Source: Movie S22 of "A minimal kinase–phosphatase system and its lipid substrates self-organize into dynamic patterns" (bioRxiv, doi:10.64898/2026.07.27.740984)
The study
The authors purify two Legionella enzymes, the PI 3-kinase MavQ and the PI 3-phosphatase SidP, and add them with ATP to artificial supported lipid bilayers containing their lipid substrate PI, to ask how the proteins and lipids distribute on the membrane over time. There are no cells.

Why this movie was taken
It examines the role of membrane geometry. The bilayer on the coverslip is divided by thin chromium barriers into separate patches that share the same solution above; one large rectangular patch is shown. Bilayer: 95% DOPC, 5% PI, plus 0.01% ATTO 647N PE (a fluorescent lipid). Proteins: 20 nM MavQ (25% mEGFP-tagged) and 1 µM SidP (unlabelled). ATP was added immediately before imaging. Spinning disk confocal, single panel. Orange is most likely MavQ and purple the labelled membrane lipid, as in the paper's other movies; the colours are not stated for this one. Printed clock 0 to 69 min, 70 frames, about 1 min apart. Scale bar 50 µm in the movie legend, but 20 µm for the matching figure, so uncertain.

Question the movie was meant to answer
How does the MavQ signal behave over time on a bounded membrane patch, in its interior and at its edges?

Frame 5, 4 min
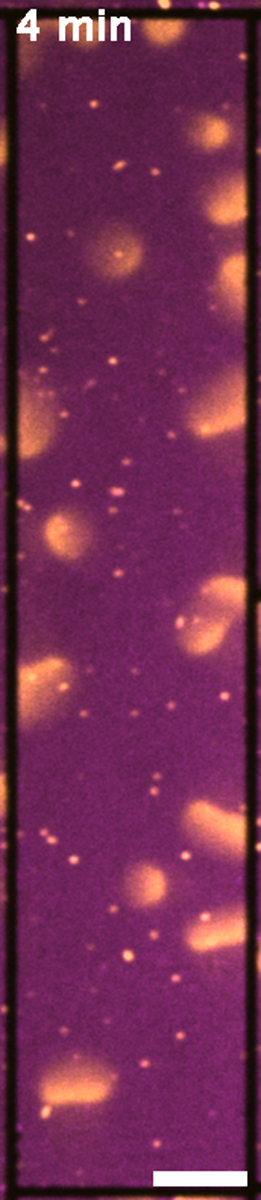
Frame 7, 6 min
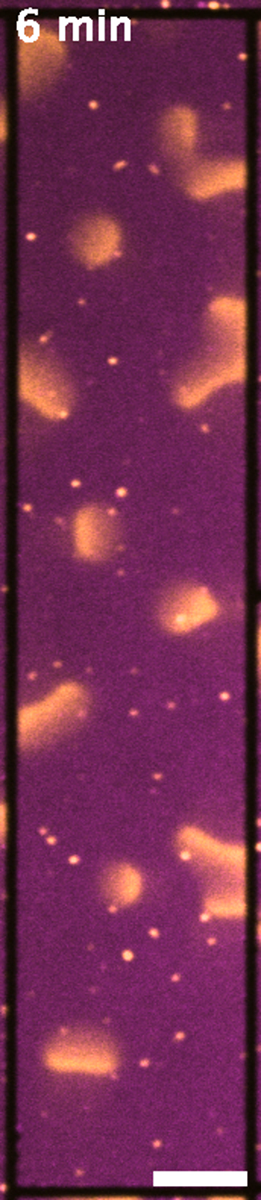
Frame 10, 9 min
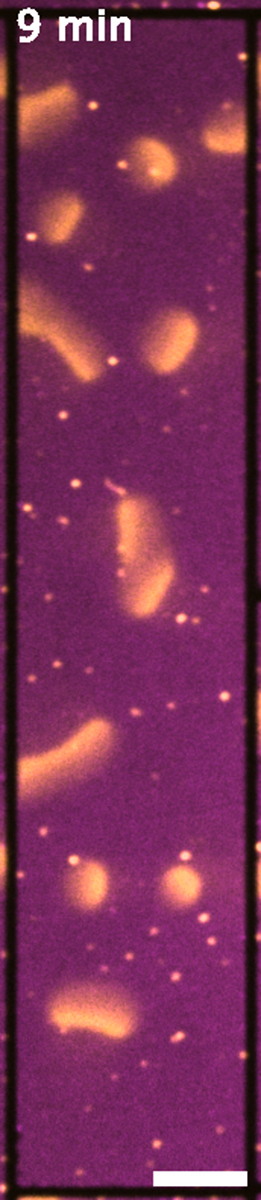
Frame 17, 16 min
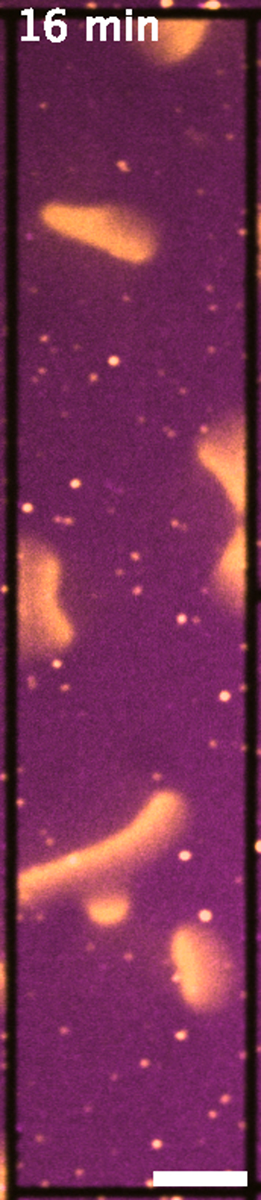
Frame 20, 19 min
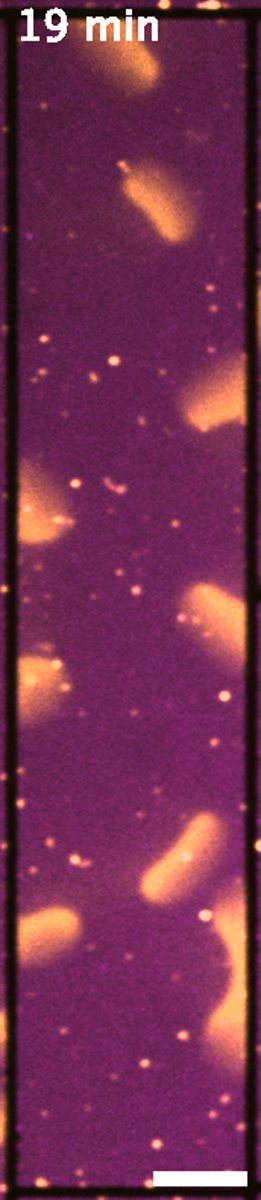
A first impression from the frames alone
A MavQ domain crosses the upper short barrier about every 16 min although each has a different origin. Seen: domains reach nearly the same position on this barrier at about 17, 32, 49 and 65 min, so the intervals are near 15-17 min. A short-lived domain also sat there at about 3-5 min. Their sources differ: an early wall domain, the survivor of a slanted wall contact, the escapee from a filled wedge, and a fragment cut from a band at the wall. The patch as a whole looks irregular because of constant fusion, splitting and death. Inference: a hidden local clock may exist, set by membrane recovery time or by circuit length and wave speed. With only four or five passages it could be chance.

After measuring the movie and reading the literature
A regular 16-minute beat at one membrane end
At one end of a membrane rectangle, four patches of enzyme swept past the short wall about 16 minutes apart and all in the same direction, but with one patch and three intervals the movie cannot tell a timing mechanism from chance, and a fixed membrane recovery clock looks unlikely.

The passages are real; a clock is not shown. On the upper short barrier four MavQ domains pass one point at 16.2, 32.0, 48.6 and 64.9 min, so three intervals of 15.8 to 16.6 min. An early domain at about 4 min fades, comes 12 min before the next, and leaves no descendant among the later passages. Drift and repeated frames are excluded. The sources are mixed, as the first reader said.

I first read this as two wave lineages sharing one loop, and the test went against that reading. Connected components do link alternate passages, 3 of 3, but every same-place pair 32 min apart in this zone is linked, 51 of 51, because fusion mixes everything; pairs 16 min apart link in 30 of 85. Following area instead, no alternate passage inherits from its supposed ancestor. The 33 min lap is just two beats.

What survives is direction and locality. At this end 4 of 4 waves go up the right wall, left along the barrier and down the left wall. The regular zone is about one patch width deep; below it almost no sampled point is regular, 2 of 483. One-way circulation with fairly even spacing is therefore plausible, with wall speeds near the paper's if the bar is 20 um. What sets the spacing is untested.

A fixed 16 min recovery time is unlikely as the sole cause: returns span 8 to 32 min and early returns are as bright as late ones; one pair of bands crosses the lower barrier 11 min apart. Yet returns do peak at 14 to 17 min, and in S23 corrals and lanes have similar periods, so a softer preferred interval set by composition is not excluded. A shared clock is unlikely, as the neighbouring membrane flashes 23 min apart.

Chance is as likely as circulation. Random draws match the regularity in 1 to 4% of cases, before allowing for the choice of site. The other short barrier is irregular, and one point within the regular zone shows 6.3 and 19.0 min. Unbounded membranes show no sharp interval. No second rectangle exists.

The paper reports reflection here and rotation in small corrals; its figure of this movie stops at 20 min, with one passage and no interval. The nearest opened work is rotation of Min waves in chambers; what remains new is small. Several rectangles of different width at one composition, imaged for many beats, would decide.

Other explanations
1. Chance (0.4). For: three full intervals, site chosen afterwards; random draws of three intervals from this patch give CV<=0.03 in 1.2% and <=0.06 in 3.8%, before allowing for many possible sites; lower barrier is irregular; right wall y=150 has 6.3 and 19.0 min. Against: same direction 4 of 4 and the beat fills a zone about one patch width deep.
2. Local recovery clock of about 16 min (0.15). For: patch-wide returns peak at 14-17 min, and in S23 corrals and lanes have similar periods (6.9 and 8.5 min medians), which favours a composition-set period over a path-set one. Against: 5-95% range 8-32 min; returns after 6-12 min are as bright as after 15-18 (pixel counts, some may be one domain going in and out at a wall); one pair of separate bands crosses the lower barrier 11.0 min apart at full strength.
3. Shared-solution or instrument clock (0.03). Against: the neighbouring membrane lights up at about 28 and 51 min.
4. Lap of the whole perimeter (0.01): about 2700 px at 20 px/min needs about 135 min (inference).
5. Display artefact (0.01): a check.

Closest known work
Nearest, opened: PMC5217063 (Min proteins in closed chambers, passages read): chamber geometry selects oscillation, spiral rotation or travelling waves. Same: confinement gives rotating waves. Differs: other proteins, closed chambers. 
PMC13116265 (opened, passages): Min waves in artificial cells; wavelength and speed scale with size, period does not, which leaves a composition-set period plausible.
PMC8226329 (opened, passages): two waves in one atrial circuit, each lap twice the apparent cycle; an analogy only, since my lineage test did not support it here.
PMC13483921 (source preprint; text read through the supplement PDF): reflection and corral rotation, no timing in the rectangle.
PMC11079865 (abstract only): PIP3 waves and membrane topology.
What is left as new: only a regular one-way passage at one end of a large open rectangle in this system, seen once.

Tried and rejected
Two alternating lineages: dropped, since component links at 32 min lag are universal in the zone (51 of 51, 52 of 53 at a higher threshold; same named links at 3 thresholds and 3 linking rules). Area labels also went against it: W1 gave 0.0 of W3, W2 gave 0.0 of W4 and W0 gave 0.0 of W2, while W2 gave 0.92 of its direct successor W3. 
Size scaling with S23: corrals of about 60 px (about 20 um) rotate in 6.4-8.1 min (n=16), lanes return in a median 8.5 min (5-95% 6.5-19.2); proteins differ (50 nM, 2 uM), and the similar values do not favour path length. 
Unbounded membrane: S6 panel with the same protein mix, median 20 min, IQR 16-26; S15 (20 nM, 2 uM), median 13.8, IQR 10.4-18.2 (2 min frames): no sharp 16 min interval. 
Lower barrier at x=100: 17.3 then 11.0 min; at x=200: 23.5 then 12.6; first passage leftwards, the next two mainly rightwards. 
Other speed fits: 13-17 px/min on the left wall lower down, where the windows mix turning points and straight runs; top-strip fits (2.9 and 14) are unreliable. Strip under the clock text unusable.

